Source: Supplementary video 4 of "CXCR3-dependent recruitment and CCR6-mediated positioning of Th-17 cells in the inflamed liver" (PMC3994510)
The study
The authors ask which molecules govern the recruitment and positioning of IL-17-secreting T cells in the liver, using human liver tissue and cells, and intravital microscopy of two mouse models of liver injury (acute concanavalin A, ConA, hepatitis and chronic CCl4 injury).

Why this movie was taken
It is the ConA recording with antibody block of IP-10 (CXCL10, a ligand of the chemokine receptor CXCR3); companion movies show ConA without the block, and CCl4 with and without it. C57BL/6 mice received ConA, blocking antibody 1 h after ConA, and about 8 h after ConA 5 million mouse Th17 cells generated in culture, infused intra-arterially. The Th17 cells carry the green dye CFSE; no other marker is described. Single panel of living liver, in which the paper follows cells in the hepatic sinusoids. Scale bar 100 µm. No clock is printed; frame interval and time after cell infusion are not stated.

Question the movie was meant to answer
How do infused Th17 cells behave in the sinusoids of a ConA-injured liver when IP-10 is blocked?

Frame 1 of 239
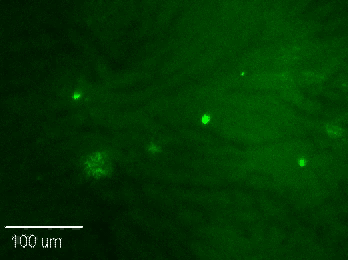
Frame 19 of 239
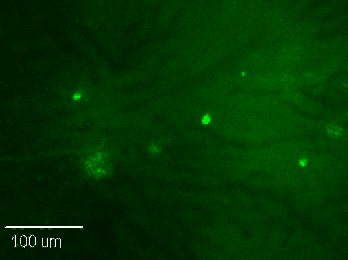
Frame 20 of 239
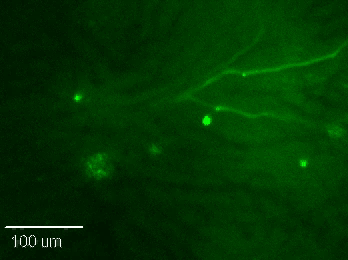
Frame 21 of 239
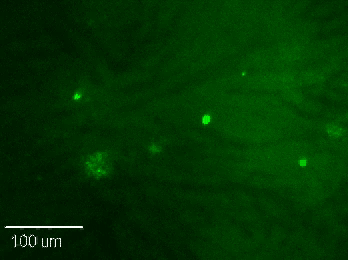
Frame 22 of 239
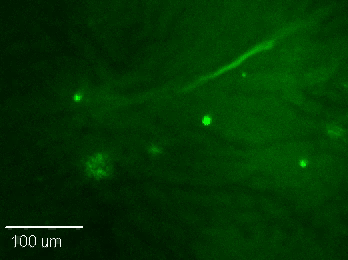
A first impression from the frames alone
Retained Th17 cells sit about 10-15 µm off the tracks of passing cells, so arrest may happen in side channels or pockets. Seen: lower-branch tracks repeatedly bend round the central arrested cell at about 12-20 µm from its centre (67, 115, 146, 196, 209) without moving it. The newly captured cell comes to rest roughly 14 µm from where earlier upper-branch streaks ended (22, 41), and later cells pass it within about 10 µm. Known: a lymphocyte nearly fills a sinusoid, so one stuck in the main lumen should hinder the next cell. Inference: the retained cells are in a neighbouring slow channel, a dead-end pocket, an expanded space of Disse, or at another depth. Capture under the block could then depend on entering a low-flow side path more than on gripping endothelium in the main stream. Projection of vessels at different depths is the main alternative.

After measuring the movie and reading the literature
Stuck T cells sit beside busy liver capillaries
Two immune cells stuck in an inflamed mouse liver lie about 6 and 15 micrometres from the nearest path of passing cells, which is no farther than random spots in the same capillary fan would often lie, so the movie gives no evidence for special side pockets, although it cannot rule them out.

In this ConA-injured liver with CXCL10 blocked, labelled Th17 cells flash through a fan of sinusoids while a few stay put. The first reader saw that two retained cells lie beside the paths of passing cells and suggested side channels or pockets. The test that would decide this, depth and flow in each cell's own channel, cannot be run: the movie is wide-field, 10x/0.30, with one dye.

The geometry is partly right. Lower-branch cells pass the central cell at 15-18 µm (frames 67, 115, 146, 196), or 20-23 µm (20, 160, 209), and none crosses it. For the captured cell the stated 14 µm is too simple: single passes range from 6.6 to 15 µm, and the nearest track is 5.8-10 µm away depending on how much of the cell's own glare is masked.

The offset does not exceed chance. Random positions in the fan, measured with the same masks, lie as far out as the central cell in 18% of cases and as far as the captured cell in 34-56%. A third compact cell nearby also lies 16.5 µm off, so 3 of 3 are off-track, as the first reader would predict; but the joint probability is about 0.21-0.22, or 0.15-0.17 if random points are confined to dark stripes. Three cells cannot exclude a modest preference.

The captured cell's arrival tail follows the route of the frame-41 cell and leaves it only over the last 10-15 pixels, into the angle between two arms that carry cells afterwards. A stop at a fork, or a small change of depth, fits. No earlier cell crossed that exact spot, and the tissue there was not a visible dark sinusoid beforehand, so a side branch remains possible.

In the unblocked ConA movie there is no consistent offset: 3 of 7 stationary objects have a track at the masking limit, and the other 4 lie 9-15 µm away, again ordinary. Through 1 of the 7, streaks run straight in four frames without shifting it. Squeezing past and overlap in depth look alike there, and the object is dim and may not be a T cell. The CCl4 movies could not be used.

Fig. 4C appears to show the same field, with the central cell arrowed as adherent in sinusoids; neither it nor the passages read mention offsets, and Supplementary Fig. 2 is in vitro. Arrest without rolling in low-shear sinusoids is established.

Verdict: the offset is seen for the central cell and smaller for the captured one; the side-pocket explanation is untested and not supported. Network geometry in projection is best, about 70%.

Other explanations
1. Preferential retention in slow side channels, dead ends or the space of Disse: about 12%. For: 3 of 3 cells off-track; A and N not displaced by passing cells (SD <0.3 µm for A). Against: no significant excess over chance; N entered by a used path; no flow measured; mmc4 shows no consistent offset. The space of Disse is untested.
2. Arrest at a fork of the main path, N only (1 of 1 capture seen): about 35% for that cell, part of the best reading. For: it rests between two arms that still carry cells (217, 221, 235; 199). Against: one event; the fork may be an overlap in depth.
3. Same lumen, others squeezing past: possible for N (6-10 µm), unlikely for A (15 µm). In mmc4, streaks cross 1 of 7 stationary objects in 4 frames without moving it (<0.3 µm), but vertical overlap would look the same, and it is dim (peak 150-218 versus about 250), so perhaps not a Th17 cell.
4. Passing cells deflected by the stuck cell: about 2%. The route beside N is the same before and after capture (41, 199); for A there is no 'before'.
5. Drift or display artefact: excluded at this size (offsets 5-18 px, drift <=2 px).

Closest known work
Nearest: PMC4155837 (opened, passages): liver leukocyte recruitment occurs in low-shear sinusoids, brief tethering then firm adhesion, minimal rolling. Same: abrupt arrest without visible rolling. Differs: human endothelium in vitro, no vessel geometry.
PMC4330908 (opened, passages): primary adhesion in low-flow, low-shear sinusoids without rolling. Differs: focus on neutrophils and CD44.
PMC7527534 (opened, passages): review; T and iNKT cells arrest and crawl within sinusoids. Differs: no offset from flow.
PMC4460118 (opened, passages): CXCR3 ligands and CD4 T cell entry in ConA hepatitis. Differs: no flow geometry.
PMC1550823 and PMC5958313: search abstracts only.
Left as new: only a measured offset of arrested cells from transit tracks, for which I found no paper, but which does not exceed chance here.

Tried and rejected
Duplicates and drift checked. A plain skeleton-distance test gave false close passes at cells B and C from jitter of the bright cells, so masked maps and ring crossings were used. The first random comparison did not apply the same masks to random points and left out C; a check corrects both, varies the mask (4, 5, 7 px) and adds a dark-stripe comparison. B was left out of the joint test because it lies outside the fan in the blurred source region and its distance equals the mask limit. CCl4 ring hits (other1 74, 84, 102, 103; other2 55, 56) were viewed and rejected; the mmc4 hits at (63,154), suspected jitter, were viewed and are streaks. Flow direction: 165-166, 233-235 and N's tail suggest left to right in the fan, but linking cells across frames is uncertain and sequences such as 44-45-46 and 187-188-189 do not form simple rightward paths.

